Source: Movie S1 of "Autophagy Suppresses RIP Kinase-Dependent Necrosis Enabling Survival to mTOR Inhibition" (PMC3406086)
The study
The authors work with human renal cell carcinoma lines in culture. They ask how the cells respond to the mTOR inhibitor CCI-779 (temsirolimus), to chloroquine (CQ, which blocks lysosomal degradation and so autophagy), and to the two together, and whether the tumour suppressor VHL matters for the response.

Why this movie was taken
It belongs to a set of 16 movies of two lines, RCC4 and A498, with or without VHL, each left untreated or given CQ, CCI-779 or both. This one shows RCC4 cells (a VHL-mutant line) with VHL re-expressed, under normal growth conditions with no drug. It is a single panel of greyscale transmitted-light images, apparently phase contrast (the mode is not stated), with no fluorescent marker. Images were taken on an inverted microscope in an environmental chamber every 10 min for about 30 h; the printed clock (h:min:s) runs from 0:00:00 to 29:50:00. The text at the top left is a software overlay. No scale is given.

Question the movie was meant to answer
How do these cells look and behave over about 30 h without drug, as a comparison for the treated cells?

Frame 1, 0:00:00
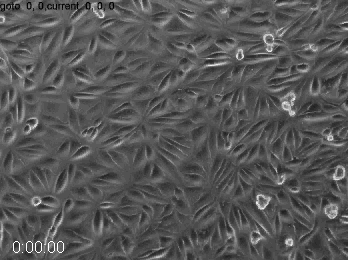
These renal carcinoma cells have lost their own VHL and had it put back. VHL is the substrate-recognition part of a ubiquitin ligase that marks hydroxylated HIF-α for the proteasome, so in other work its return quiets the hypoxia programme that VHL-null cells run even in normal oxygen. With nutrients and growth factors available, mTORC1 normally drives protein synthesis and restrains autophagy, while lysosomes clear what autophagy delivers. CCI-779 would inhibit mTORC1 and chloroquine would block lysosomal degradation; here neither is present, so the cells show their baseline growth, movement and survival.

The culture starts as a nearly confluent, well-attached sheet. Most cells are flat and elongated, with tapered ends, and neighbours align in local bundles and fans that converge on shared points, probably because crowded, polarised cells steer one another by contact. Only small, thinly covered patches remain, so there is little free space to spread into.

A minority of cells have rounded up and become strongly refractile, singly or in small clusters. Smooth, single ones could be in mitosis, when cells loosen their adhesions; lumpy, clustered ones are more likely dying or detached cells resting on the sheet. One frame cannot separate these: division should end in two respreading daughters, death in blebbing or shrinkage without respreading.

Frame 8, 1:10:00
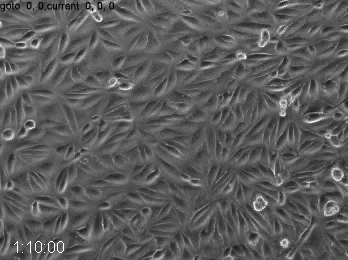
The cells are already dividing, and they do it while still spindle-shaped. Left of centre, an elongated cell thickens and brightens from 0:20, a bright cleft crosses it at 0:50, and two halves lie flat by 1:10; below and right of centre another thickened spindle cleaves at 1:10. In other work most animal cells round fully for mitosis (PMC7423972), whereas some cells confined in 3D matrix stay elongated through it (PMC4872764). Crowding or strong attachment probably limits rounding here.

Around them the sheet remodels in place, as neighbours slide and re-angle within their bundles with no obvious collective flow.

Full rounding is a separate, changing state. Near the left edge, a flattened cell becomes smooth, round and refractile, which could be mitotic entry, while the bright cell lower on that side loses its round outline and settles among its neighbours. In the upper left-centre, two adjacent elongated cells brighten one after the other; the left one is round by 1:10, so they start as neighbours and not as halves of one cell.

The large lumpy bodies at lower right persist without cleaving or flattening, which favours dying or poorly attached cells. Some turnover or loose attachment therefore belongs to the drug-free baseline.

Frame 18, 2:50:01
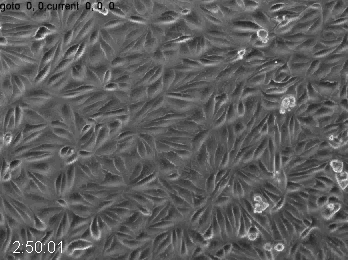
The sheet keeps its cover while several cells complete division. In the upper left-centre, the right-hand of the two bright neighbours cleaves at 1:20, so three bodies are briefly present; its two halves are low, adjacent and aligned by 2:00–2:20. On the right, below the rounded cluster's level, a bright spindle splits at 1:50 and both halves are flat by 2:20. A third does the same near the top at about 2:00. Matched halves that re-spread within about 30 min are what cytokinesis predicts, although no chromosome marker confirms it. Near the left edge, two rounded bodies joined since the start also lengthen together into aligned cells by about 2:10, probably sisters caught late in division.

Other rounded cells do not recover. The large body at lower right keeps its scalloped outline until about 2:00, then breaks into lobes without flattening, probably apoptotic blebbing or the break-up of a loose clump. The round cell at the far left edge shrinks and turns grainy, so death now looks likelier for it than mitosis. Near the bottom right, a second round body appears beside a bright one, but it comes from its own flat cell, which rounds from about 1:30 and is drawn close, so the two are not daughters.

Right of centre, thin straight processes lengthen between aligned cells, probably pulled out under actomyosin tension.

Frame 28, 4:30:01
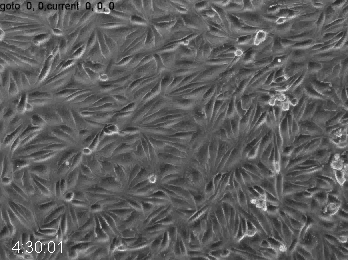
Division and cell loss go on side by side while the living sheet re-aligns around both. In the upper left, a thickened spindle cleaves at 3:10 and its halves flatten within about 30 min; another bright spindle there splits at about 4:10. At the left, below the middle, a cell cleaves at 3:30 into two bodies that respread unequally, one staying rounder.

The clearest death is at the right edge: a refractile cell with a smooth outline at 2:50 is lobed by 3:00–3:10, then breaks into small bodies without respreading. That abrupt change fits apoptotic blebbing, in which caspase-activated ROCK1 drives cortical contraction in other cells (PMC8087448), although no marker confirms it here. Right of centre, the compact cluster loosens into a chain of still-rounded bodies, so its members are probably poorly attached.

Of the two rounded neighbours near the bottom right, one fades into the layer while the other turns grainy. Below centre, an elongated cell contracts at about 3:10–3:30 into a small round body that remains rounded without cleaving, so its fate is open.

The thin parallel processes draw together into one strand, and the cell below straightens along the same axis, probably under shared actomyosin tension.

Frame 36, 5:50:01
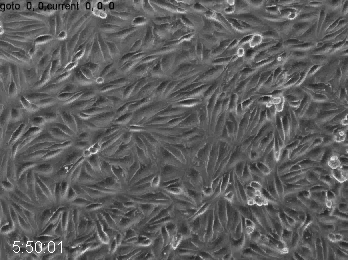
Rounding is reversible in some of these cells, so a refractile outline alone marks neither mitosis nor death. The round cell below centre, left open earlier, stays bright until about 5:20, then dims and elongates by 5:50, re-attaching as one cell after some two hours. That is long for a mitosis and leaves no pair, so adhesion loss and recovery is the better reading.

Left of the thin strand, a teardrop-shaped cell brightens, and at 5:00 a small bright ring sits at its blunt end, losing its halo over the next 10–20 min. The ring is much smaller than the teardrop, so it may be only part of the cell. Cytokinesis, with the other daughter in the tapered end, would fit; so would a brief contraction, and the low contrast of what remains cannot settle it.

Left of centre, an elongated cell draws back toward a round neighbour between about 5:00 and 5:20, leaving a compact group of rounded bodies. Cortical contraction after rear release would explain this; a division is not excluded.

Near the lower right, a broad, lobed body condenses into small, bright remnants without respreading, which favours death. The nearby rounded cluster persists. The thin strand shortens, probably as its anchorage gives way, while the surrounding sheet remains intact.

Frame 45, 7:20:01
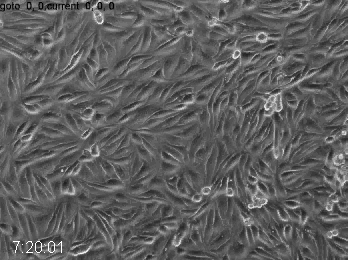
Division, reversible rounding and scattered death continue while the flat sheet holds. The clear division lies just above and right of centre: a spindle brightens between 5:20 and 6:00, a cleft crosses it at 6:10, and two low, end-to-end cells remain by 6:40. Its axis follows the parent cell's long axis, so daughters enter the existing bundle in line.

The round bodies below centre have another origin. One contracts from a flat cell by about 6:30, another nearby does likewise, and the close neighbour rounds from its own flat cell at about 7:00–7:20. Several crowded cells are therefore losing adhesion one after another, probably under shared tension.

The compact group left of centre loses most of its halo by about 6:20–6:30 and fans out as dark, low profiles, but one member contracts again and is refractile by 7:10. Its re-attachment was thus incomplete.

At the right edge, the large refractile bodies keep their outlines until about 7:00, then turn ragged and granular by 7:20, probably late apoptotic break-up. The body below the lower-right cluster also becomes grainy and shrinks without spreading. The cluster itself compacts into one irregular mass, with no sign of its cells re-entering the sheet. Below the cluster right of centre, a forked cell narrows to a single long process, probably under tension.

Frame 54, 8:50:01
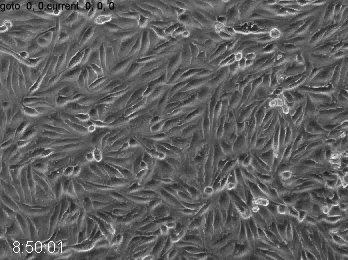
One cell now shows division with full rounding, as well as the spindle-shaped form seen earlier. Just right of the lower-right cluster, a flat cell becomes a smooth, refractile round body by 7:40–7:50, is two small adjacent bodies at 8:00, and both lose their halos by 8:20. That is the order and pace of mitotic rounding, cytokinesis and respreading, although daughters are hard to follow once flat.

Other rounded cells take slower courses. Left of centre, a compact round cell at 8:00 lies in a close pair by 8:40, its partner being a low neighbour that rounds beside it. Below centre, one of the rounded neighbours dims into the layer while the other stays round, as expected of independent cells.

The lower-right cluster condenses into a smooth capsule with small bodies beside it, probably dying or aggregated cells. Near the top right, a taut bright edge forms between two rounded cells by 8:20, and from 8:40 neighbours part along it, leaving a dark strip that holds bright particles. It is probably a gap opened by tension, with debris on the exposed substrate, though contracted margins border it.

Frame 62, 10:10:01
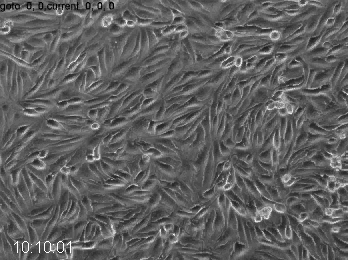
The sheet seals small gaps and adds daughters while scattered deaths continue. In the upper left, a spindle thickens at 8:40–8:50, is two bodies at 9:00, and these move apart along the parent's axis and flatten by 9:30. Close by, another spindle splits into two rounded halves at 10:10; their respreading is not yet visible.

Near the top right, the dark granular strip between the two rounded cells narrows by 9:20–9:40 as aligned cell edges close over it. It was therefore a brief opening, closed by neighbours spreading. The right-hand cell stays round throughout, which is long for an ordinary mitosis.

Below centre, the remaining rounded cell dims and lengthens between about 9:20 and 9:50, rejoining the layer singly. The close pair left of centre stays compact.

At the upper left, a large oval body that has been refractile since the start turns ragged between 10:00 and 10:10, an abrupt change that suggests blebbing. The lower-right capsule becomes lobed from about 9:40 and clumps with its small neighbours, favouring death or aggregation over recovery. Just above it, a broad ring-like cell contracts into a compact bright body by 9:30; its fate is open.

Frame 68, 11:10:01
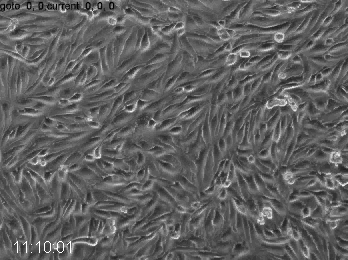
Divisions are frequent in this hour, with at least five cells cleaving. At the left, a thickened cell becomes two bodies at 10:30, both low by 11:00. Near the left edge, a large bright-rimmed cell gives two smooth, equal, rounded bodies at 11:00 that are still in contact at 11:10; their matched size and clean outlines favour cytokinesis over blebbing. Toward the top right a spindle splits at 10:50, and two more, one at the upper right and one above centre, show a bright cleft at about 11:00–11:10. In each case a single thickened spindle is replaced within 10 min by two halves along its long axis, the same sequence as the earlier divisions.

Left of centre, a small round cell loses its halo and flattens by 11:10, which fits re-attachment. The ragged upper-left body shrinks to a more compact form without spreading, still favouring decline.

Right of centre, the rounded cluster draws together by 10:40 into an arched mass. Its members probably adhere more strongly to one another than to the sheet; fusion cannot be inferred. Above it, one member of a rounded pair elongates and moves away but stays refractile. The round cell near the top right has still not divided, further weakening an ordinary mitotic reading.

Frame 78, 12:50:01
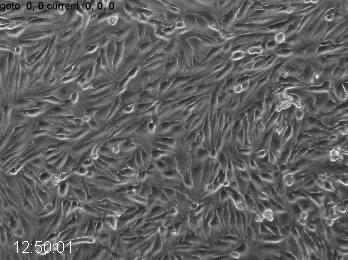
The cells keep dividing within the sheet, and the clearest case is near the centre. A flat cell thickens between 11:30 and 12:00, cleaves at 12:10, and two similar cells lie side by side, losing their halos, by 12:40–12:50. In the upper part, left of centre, a teardrop-shaped cell pinches in two at 11:30: a small round half at its blunt end flattens while the tapered half stays above.

Upper right of centre, a rounded cell has a second body beside it from about 12:40. The first keeps its size, and the second comes from a tapered flat neighbour that contracts against it, so this is probably not cytokinesis.

The small round cell right of centre loses its halo by about 12:00, probably re-attaching. Above it, a long cell contracts by 12:20 into a grainy body; its fate is open. Toward the right edge, a ragged cell shrinks to a bright remnant, favouring death.

Beside the dividing cell, neighbours draw apart around a smooth patch from about 11:40, either a small gap or a very thin, spread cell. A small body beside the lower-right cluster briefly elongates, then compacts; it may still be alive, so the earlier death reading for that cluster should not cover every member.

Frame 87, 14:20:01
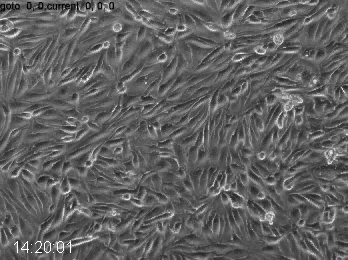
The cells add further divisions and recover several rounded neighbours. At the left, a triangular thickened cell is crossed by a bright cleft at 14:10; in the upper left-centre an elongated, bright-rimmed cell pinches into two stacked halves at the same time. Both show the single-to-double change within one 10-min step that has marked cytokinesis in this culture, though respreading of these halves is only starting.

Upper right of centre, the two apposed round cells lose their halos together by about 13:20–14:00 and lie flat and aligned. They were separate neighbours when they came into contact, so their matched respreading shows that contact alone can make unrelated cells look like sisters.

Other cells recover singly. The grainy body below the right-of-centre cluster lengthens into a smooth, tapered cell by 13:40–14:00, so its contraction was probably not death. Farther below, a rounded cell draws out into a hooked, spread form. Next to the persistent small round cell between them, a neighbour contracts by 13:40 but then dims and turns grainy.

The ragged body at the right edge stays lobed, and the lower-right cluster compacts without respreading, still favouring death. The round cell near the top right turns granular without dividing, making poor attachment or decline likelier than normal mitosis.

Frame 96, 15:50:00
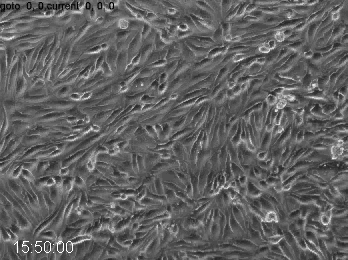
The sheet gains more daughters while neighbours also gather and re-attach. On the right, a thickened spindle shows a bright cleft at 14:40 and its halves flatten by about 15:00. Above centre, another splits by 15:10, and in the upper left-centre a third cleaves at 15:40. Fading within 20 min is therefore compatible with completed cytokinesis in these cells, which round little and need little respreading.

Left of centre, the two matched, adjacent bodies present by 15:50 have a different origin: a dark round cell and a bright elongated one lie apart at 14:30 and are drawn into contact by 15:30. Shared tension or cell-cell adhesion probably brings them together.

Near the top right, a dark neighbour between the two persistent rounded cells rounds up from about 14:50 and joins them. The persistent small round cell right of centre dims by 15:50, probably re-attaching. Below the cluster, the elongated cell narrows and a small rounded body appears at its lower end by 15:20.

The lobed right-edge mass enlarges without spreading, so it is probably an aggregate as well as dying cells. Below it, a dark granular strip becomes clearer, probably a gap holding a few particles.

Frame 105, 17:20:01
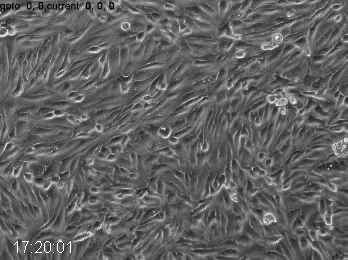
The cells divide four more times within this interval, all as thickened spindles that split along their long axis. Upper right of centre one cleaves at 16:00; at the lower left of centre and the upper left-centre two follow at 16:40 and 16:50; at the left a bright cleft crosses a spindle at 17:00. The halves stay in line with the surrounding bundle, so division adds cells without breaking local alignment.

Other rounded cells are not finishing anything. The apposed neighbours left of centre stay compact for the full 90 min. At the upper left edge, a dark patch with bright particles is bordered by a strongly refractile rim from about 16:30, and that rim is lobed by 17:20; these are probably retracted cell margins around a gap. Near the centre, a curved cell contracts from about 16:10 into a rounder body that still has a notch at 17:20, as in adhesion loss.

Below the right-of-centre cluster, the narrow cell and its small lower body draw up against the cluster by 16:20–16:40, then shrink; cortical contraction after anchorage failure is likely. The small round cell farther below is still round, so my re-attachment reading was premature.

The dark strip at the right edge persists, with small bright particles shifting inside it, which favours a debris-holding gap. The central smooth patch, however, is largely covered by neighbours.

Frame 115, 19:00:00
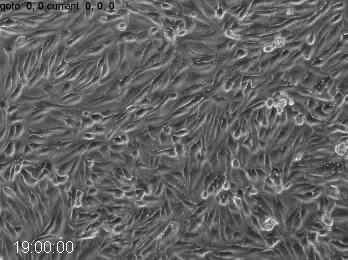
The cells mostly resolve back into the sheet over this interval, and I see no clear cleavage like those of the preceding hours. At the upper left edge, the lobed margins round the dark patch lose their brightness from about 17:50, and flat, aligned cells cover most of the site by 19:00, so neighbours can close such an opening within about an hour. Left of centre, the two apposed cells slide alongside each other, share one oval outline with a boundary between them by 17:40–18:10, and flatten together. They are still two cells, which favours joint re-attachment over fusion.

The contracting cell near the centre becomes a smooth sphere only at about 18:00–18:10, then dims and shrinks without cleaving, so temporary adhesion loss or decline is likelier than mitosis.

At the lower left, thickened cells bordering a smooth patch change from a curved rim into a scalloped ridge by 18:30. Their margins are probably contracting or overlapping as neighbours compete for space.

Near the lower right, an elongated refractile cell contracts into a grainy body, perhaps dying. The right-edge mass becomes more compact without spreading. The dark strip keeps its particles but begins to narrow, and beside it a bright, grainy body appears abruptly at about 19:00, probably a cell starting to fragment.

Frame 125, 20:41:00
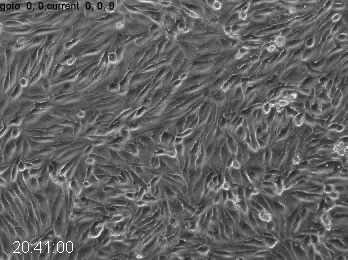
The cells close some of the remaining openings, and two spindles divide. Above centre, an elongated cell thickens from about 19:50 and is two bodies with a bright junction at 20:20; toward the top right another splits at 20:30. Both lie along the parent's long axis, as in the earlier divisions.

At the right edge, aligned cells extend over the dark strip and narrow it by 20:10–20:41, leaving a few particles; the granular patch above it is also covered. This favours my gap reading and suggests that neighbours spread readily when space opens.

At the upper left, several flat cells become small and refractile by 20:41, one of them smooth and round after contracting since about 19:50. These could be entering mitosis, but none has cleaved. The rounded body above them is the large one that has been refractile since the start, so it is not mitotic. Near the lower right edge, an arched cell gives way to two adjacent rounded bodies; whether they are sisters or neighbours is open.

Below right of centre, a smooth bright cell becomes beaded by 19:20 and then fades among its neighbours, probably apoptotic fragmentation. The right-of-centre cluster draws out into a chain along the sheet's axis, so its members remain movable rather than fused. The lower-right mass condenses into a smoother ball without spreading, which still favours decline or aggregation.

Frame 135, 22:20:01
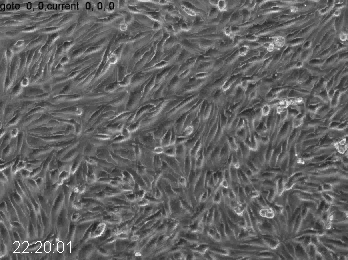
The sheet finishes closing over its right-edge opening while poorly attached cells above it keep deteriorating. The last particles in the dark strip are no longer distinct by about 21:30 as aligned neighbours cover the site. Just above, a grainy round body breaks into small bright pieces by 21:10 without respreading, probably apoptotic fragmentation.

Near the lower right edge, a large lobed body becomes granular remnants by 21:30, favouring death, whereas two smaller rounded cells above it lose their halos and probably re-attach.

The lower-right ball changes from about 21:00 into two lobes, clear by 21:50. Cytokinesis is possible, but its long history as an irregular mass favours rearrangement of clumped cells. One cell separates from the right-of-centre cluster as the rest draws into a lumpy row.

At the upper left, one refractile cell flattens and others stay round without cleaving, weakening their mitotic reading. Near the centre, an elongated cell contracts to an oval, then a nearly round body by 22:20; its fate is open.

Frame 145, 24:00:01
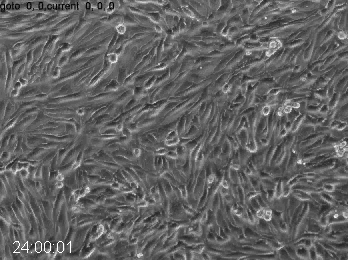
The cells continue to contract and loosen within a closed sheet, and two spindles divide late in the interval. Just below the right-of-centre cluster, a cell thickens from about 23:10 and is two small bodies at 23:40. Above and left of centre, an elongated dark cell separates into two at about 23:40–23:50, and both halves already look low at 24:00. Division therefore continues in the crowded sheet.

Near the centre, the open-fate oval cell first elongates by 22:41, then draws back toward its neighbours into a rounded body by 23:10. It appears as two grainy bodies at 23:40 and relaxes into an angular, flatter outline by 24:00. Cortical contraction after anchorage release, then partial re-attachment, probably explains this better than cytokinesis.

The lower-right lobed mass becomes more uneven without spreading, further weakening a division reading. Beside it, a grainy cell rounds by 23:30 and dims by 24:00; another grainy cell rounds above it, with its fate open.

At the left, a round cell gives way to small adjacent bodies by 24:00, and a separate pair is clear lower down; both could be daughters, but neither has respread. In the upper left, two cells remain round without cleaving. The right-of-centre cluster bunches at 23:30 and then opens into distinct round bodies, again arguing against fusion.

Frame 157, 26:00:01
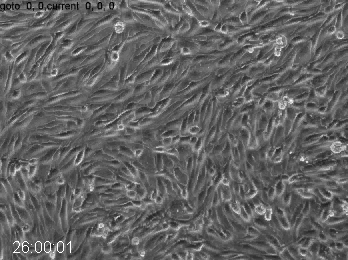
The cells again split between recovery and breakdown. The round cell that had separated from the right-of-centre cluster loses its halo from about 24:40, is a dark, compact cell by 25:20 and lies low among its neighbours by 26:00. That fits renewed adhesion, so hours of loose attachment can be survivable. The cluster it left bunches into a lumpy body.

At the lower left, an oval refractile cell turns granular by 24:20–24:40 and leaves small separate bodies from 25:00, probably apoptotic fragmentation. In the upper left, the higher persistent round cell becomes lobed by 26:00, more like blebbing than cleavage. The two candidate pairs at the left dim into the layer; daughters respreading is possible, but matched partners cannot be followed.

The right-edge mass compacts into a smoother ball, and the lower-right lobes draw apart without spreading. Below the mass, a thin dark line becomes distinct again by about 24:30–25:30 where the earlier gap had closed, so the neighbours' cover there is not permanent. The bright particles beside it are the stationary remnants of the cell that fragmented there, still uncleared after several hours. Below centre, neighbours curve around a smooth patch by 25:20, either a new gap or a thinly spread cell.

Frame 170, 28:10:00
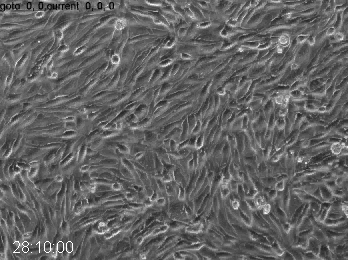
The cells keep the sheet connected while small openings form and rounded cells take mixed paths. The right-of-centre cluster loosens by 27:30: a body separates below it, and part of the cluster is dimmer and grainier by 28:10. Partial re-attachment is likely, but decline could look similar. Near the centre, an oval refractile cell loses its outline by about 27:30 without a visible pair, favouring adhesion recovery over division.

In the upper left, neighbours part along a dark, granular strip from about 27:00, probably a narrow gap or contracted margin. Right of the lower-right group, a smooth patch becomes clearer from 27:00 as bordering cells turn angular, perhaps under tension. The patch below centre persists but loses its sharp curved rim.

The lower-right bodies bunch by 27:30, then draw apart without spreading, and an oval neighbour contracts into a compact body. The upper-left lobed cell has not fragmented, so my blebbing reading lacks support; the round cell below it still has not cleaved.

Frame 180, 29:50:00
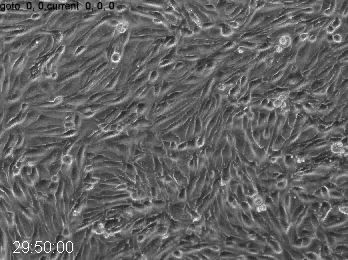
The cells end the record as a crowded, aligned, living sheet that still remodels and occasionally divides without drug. Near the top left, a spindle shows a bright cleft at 28:20 and its halves are low within about 30 min, the same sequence as in the first hour.

At the lower left, a flat cell contracts by 28:30, is a smooth sphere by 29:00, then turns grainy and settles low by 29:50. That is roughly the length of a mitosis, but no matched daughters are clear before the record ends, so division and reversible adhesion loss both remain possible. A second cell above it rounds from about 29:20; its fate stays open.

The compact neighbour beside the lower-right group loses its halo by 28:30, probably re-attaching, while the rest stay clumped. Nearer the lower left, cells part or contract around a dark, granular patch that is clear by 29:00, and a smaller one appears above the centre by 29:20; local tension would explain both. The lower of the two round upper-left cells has not cleaved in some nine hours, making ordinary mitosis very unlikely.

The baseline therefore includes division, rounding, recovery and scattered loss with the sheet largely intact. Shape alone cannot report VHL, mTORC1 or autophagy activity.

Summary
VHL-restored RCC4 cells form a nearly confluent, contact-guided sheet that keeps dividing and becomes more ordered. Division mostly happens without full rounding: a spindle-shaped cell thickens and brightens for about 20–40 min, a cleft crosses it within one 10-min step, and two halves flatten along the parent's axis (0:50, 1:50, 6:10, 9:00, 12:10, 17:00, 28:20). About thirty such sequences can be followed, most before about 17:00, with several in some hours (five at 10:30–11:10) and only a few later. One cell rounds fully, splits at 8:00 and flattens by 8:20. At 0:00 the cells lie in short bundles and fans; their agreement in orientation at about one cell length roughly doubles by 29:50, and they look narrower and more closely packed. Other cells round up for different reasons. Some rejoin the sheet singly (below centre, round 3:30–5:20; right of centre, by 13:40–14:00). Others fragment (right edge, about 3:00; lower left, 24:20–25:00), probably by apoptosis. Some clusters stay rounded for hours. Neighbours cover an opening at the right edge by about 21:30–22:20, but a thin dark line reopens there by about 25:30, beside uncleared remnants of a dead cell.

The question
The movie answers this clearly for general appearance and well for behaviour. Without drug, VHL-restored RCC4 cells stay mostly flat, elongated, attached, motile and dividing for about 30 h; 0:00, 14:20, 20:41 and 29:50 show the intact sheet. Scattered rounding, recovery and probable death belong to the baseline, so a drug effect should appear as fewer cleavages, more or longer rounding, or widespread loss. Division rate is not measured: flat daughters are hard to follow under crowding, no chromosomes are marked, and cells were not counted. The movie cannot report autophagy, mTORC1 or VHL activity, and cannot show what VHL or either drug does without the companion movies.

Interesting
1. Most divisions here skip full rounding, although animal cells usually become spherical for mitosis (PMC7423972) and elongated mitosis is better known in 3D matrix (PMC4872764). Crowding, strong adhesion or low cortical tension could each explain it. I am fairly confident of the sequence, less of its cause. Conversely, long-lasting round cells mostly do not divide, so rounding is a poor mitotic count. A histone reporter with a focal-adhesion marker, at low and high density, would test this.

2. Rounded cells or clusters recur in nearly the same places right of centre, near the top right and in the upper left from 0:00 to 29:50; the upper-left body can be followed throughout. They could be loosely attached survivors, dying cells or extruded cells held on the sheet. Persistence is fairly certain; the identity of every cluster member is not. A caspase reporter and confocal sections would test viability and position.

3. Alignment increases through the whole record, while clear divisions become scarce after about 17:00. Contact guidance, axial division and rising density may order the sheet, and crowding may slow division, though thicker layers also hide clefts. In the untreated VHL-mutant companion movie the same alignment measure does not rise, but that is one field with different contrast and starting density. Counting divisions and orientation at matched density in both lines, with ROCK inhibition, would test a VHL contribution.

